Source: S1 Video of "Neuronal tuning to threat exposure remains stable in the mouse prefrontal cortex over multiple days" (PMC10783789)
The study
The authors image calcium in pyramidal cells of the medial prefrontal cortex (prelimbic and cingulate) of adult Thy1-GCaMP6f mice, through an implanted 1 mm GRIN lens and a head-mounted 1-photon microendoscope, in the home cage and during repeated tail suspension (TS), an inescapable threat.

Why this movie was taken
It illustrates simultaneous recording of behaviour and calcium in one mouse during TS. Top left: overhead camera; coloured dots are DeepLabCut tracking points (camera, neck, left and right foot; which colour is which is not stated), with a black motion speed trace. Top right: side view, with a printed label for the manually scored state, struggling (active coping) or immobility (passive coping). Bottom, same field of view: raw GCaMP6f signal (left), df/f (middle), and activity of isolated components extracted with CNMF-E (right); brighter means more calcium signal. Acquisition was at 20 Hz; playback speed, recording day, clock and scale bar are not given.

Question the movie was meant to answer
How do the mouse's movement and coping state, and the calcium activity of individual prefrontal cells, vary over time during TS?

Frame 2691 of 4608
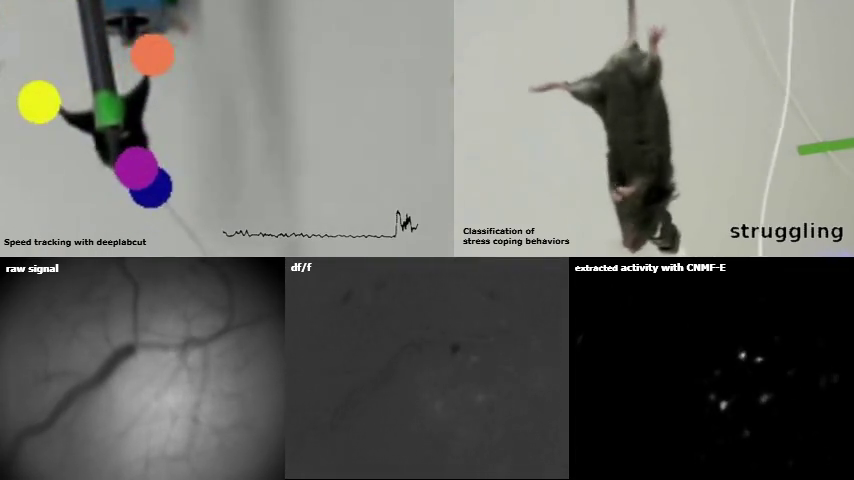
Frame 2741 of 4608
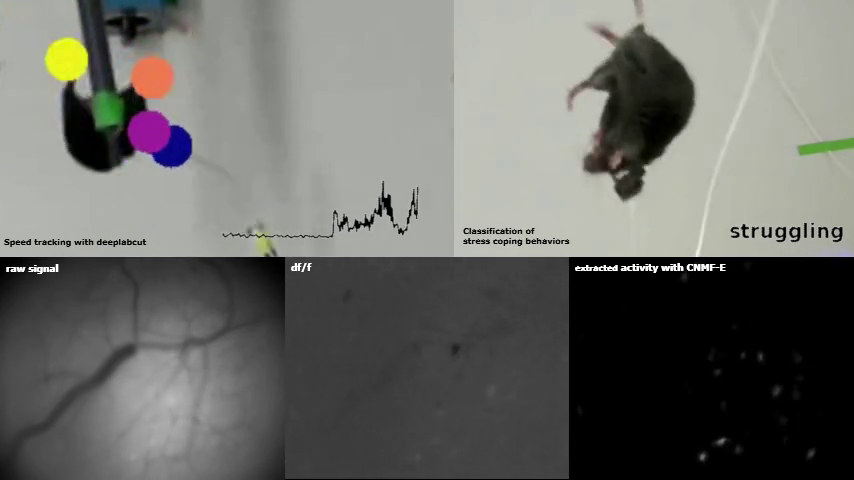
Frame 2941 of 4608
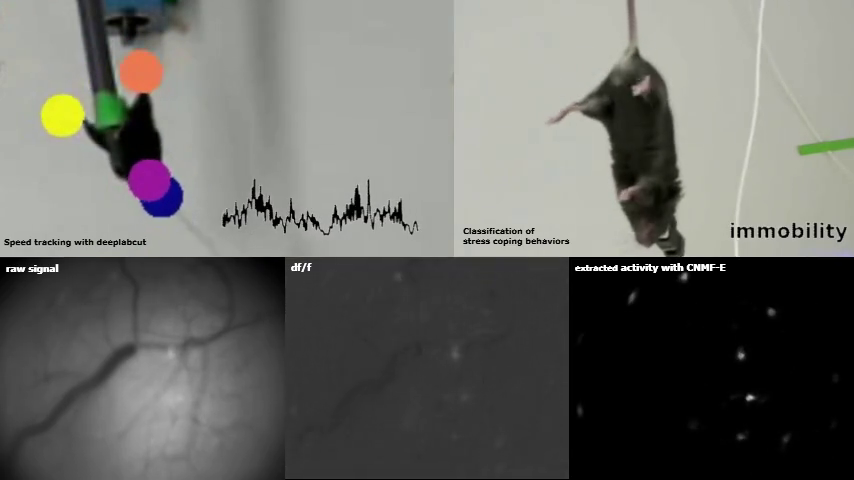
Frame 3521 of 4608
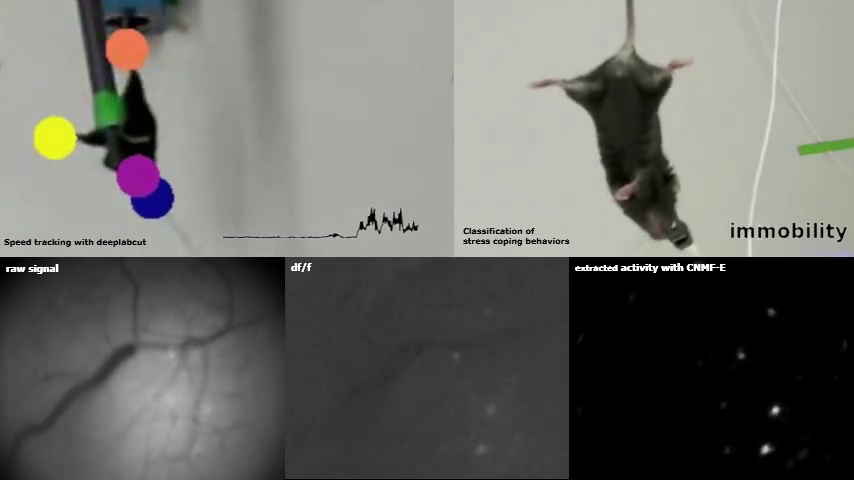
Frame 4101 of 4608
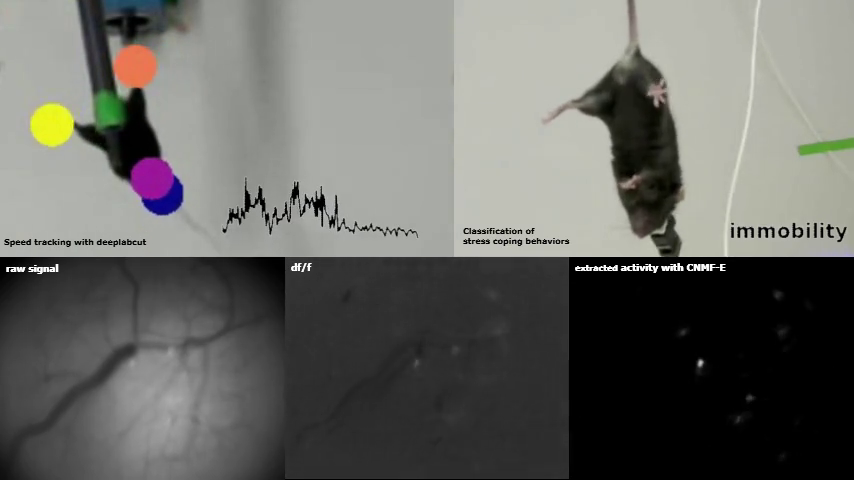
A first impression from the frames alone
The 'passivity' spot is also dark in deep stillness, sometimes before effort begins. Seen: the spot is dark in many struggling frames (211, 1621, 1709, 1972, 2741, 2760, 2892) and bright soon after effort or with low residual movement (920, 2111, 2941, 4101). It is also dark or below background in immobility frames 2629, 4338 and more weakly 4469, when speed is almost flat, and struggles follow 2629 and 4469 fairly soon. Inference: the cell may report the exit from effort or an intermediate arousal level rather than passivity itself, with an inverted-U relation to arousal. Alternatively it may fall in anticipation of the next effort. It also stayed bright in some struggles around 491 to 1001, so its relation to state changes within the session.

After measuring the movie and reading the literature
A stillness-tuned prefrontal spot dims during stillness
In one hanging mouse, a spot in the prefrontal cortex is brighter in stillness than in struggling and loses about a fifth of its on-off range over most long still periods; its dark frames in stillness are brief dips, not a silent state.

Limits first: this is one spot in one mouse, seen every eighth frame, with no arousal measure or blood-flow control. No other movie shows cells.

The first reader saw a 'passivity' spot go dark in deep stillness and proposed an exit-from-effort signal, an intermediate-arousal signal, or anticipation of the next struggle.

The spot is two sources: an upper one on the vessel and a lower one, 7 px away, shown by CNMF-E. I followed the upper one in the raw panel, because no extracted pixel tracks it well (best r 0.33). It is lower in 16 of 16 struggle bouts than in neighbouring stillness, though only slightly in several early bouts.

The dark still frames are real but brief. At 2625 and 4337-4345 it is low with brighter samples close by; 2633 is average; 4473 is already scored as struggling. None of 136 deep-still frames reaches the late-struggle median, and lows last one or two samples. That these are gaps between calcium transients is untested.

A weaker form of the reader's idea survives. The source ended lower than it began in 9 of 9 long low-speed bouts after frame 2100, by about a fifth of its range. With all label-defined bouts the count is 11 of 15. The fall is local: no other of 1645 grid positions fell as much. Against a neural reading, a large-vessel control also fell in 9 of 9 bouts, by a sixth as much. Against 'fewer events', peak counts fell in only 6 of 9 (p=0.33). Time since effort is weakly favoured (p=0.044), but it correlates -0.85 with residual speed, so cause is open. A separate arousal peak is not needed (squared-speed term 0.01). The dip before the next struggle does not beat chance (p=0.10 to 0.20), on only nine onsets. Few components share the pattern: 3 of 75, and 1 of 8 immobility-tuned.

The paper covers most of the setting. Its Fig 3a, day 1, carries a behaviour bar that matches this movie (r 0.78, best shifted 0.18), so it is probably the same session. The immobility cell there, #108, peaks intermittently but is quiet in the first half, so it is a different cell. The paper also reports early transition cells and population progression through each epoch. The nearest outside result I opened, PMC8110519, describes sustained and offset units in freezing. What is left is a modest example: one source that dims within most still bouts.

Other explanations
1. Inverted-U with arousal. FOR: raw speed bins peak at 2-8. AGAINST: 0/136 deep-still frames reach the late-struggle median; with time since effort included, the squared-speed term is 0.01. Arousal was not measured, and movement is strongly collinear with time. About 0.1.

2. Anticipatory fall before effort. FOR: last sample before onset 1.140, against 1.158-1.189 at 8-48 frames before; time-to-next coefficient 0.20 in the expected direction. AGAINST: p=0.10, 0.11 and 0.20. Nine onsets at 8-frame sampling are weak power, so it is not excluded. About 0.2.

3. Exit-from-effort cell. FOR: highest near 8 frames after offset (1.230). AGAINST: still 1.174 at 88 frames and 1.136 in the last fifth of the 400-frame bout. As sole account about 0.05.

4. Vessel tone, bleaching, motion. FOR: vessel/global falls within bouts (-0.005, p=0.008); a large-vessel control also falls in 9/9 (mean -0.005, p=0.0039); another vessel control correlates -0.61 with the spot in deep stillness, perhaps because its reference patch catches spot light (inferred). AGAINST: the spot's fall is about 6 times larger; vessel coefficient -0.06, p=0.50; uniquely large on the grid; fitted field shift at most 0.4 px; flat floor in struggling. Whole fade about 0.25.

5. Mixed sources. Real: a second component lies 7 px below, correlating 0.49 with the upper in deep stillness, so some of the signal is shared or bleeds over.

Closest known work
NEAREST: PMC10783789 (source, opened in passages and all main figures). Same preparation, probably the same session: immobility cells, early transition cells, population progression within epochs, and an immobility cell with intermittent peaks (Fig 3a). Left as new: one pixel source that dims within still bouts.

PMC8110519 (opened, passages): dmPFC units in conditioned freezing show a sustained change plus phasic onset and offset responses; 4 Hz-modulated units fire most at sustained plateau and offset. Same: dynamics inside immobility bouts in mouse dmPFC. Differs: freezing, electrophysiology, and those units are strong toward offset.

PMC12273993 (opened, passages): dmPFC sustained neurons match freezing during threat retrieval. Same: sustained passive-defence activity. Differs: sound-cued; no decline in hanging stillness in what I read.

PMC5871355 (title and opening only, search result): CNMF-E; names large background and overlapping sources as difficulties in such data.

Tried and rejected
Silent state in deep stillness: not seen (0/136 frames). Anticipatory dip: p=0.10, 0.11, 0.20. Intermediate-movement peak: squared-speed term 0.01. Fewer peaks late in bouts: 6 of 9 fall, p=0.33. Rhythm: no autocorrelation at sampled lags; faster rhythm cannot be judged. Field motion: shifts 0 to 0.4 px. General trait: 3 of 75 CNMF-E peaks fall in at least 8/9 bouts, 2 rise; 1 of 8 immobility-tuned peaks falls so. Posture: |r| at most 0.34 within struggles. Spot as Fig 3a cell #108: rejected. Correction to my first draft: 'nine of nine' held for bouts chosen by low speed after frame 2100; with all label-defined bouts it is 11/15. First label call failed on memory, redone in a check.

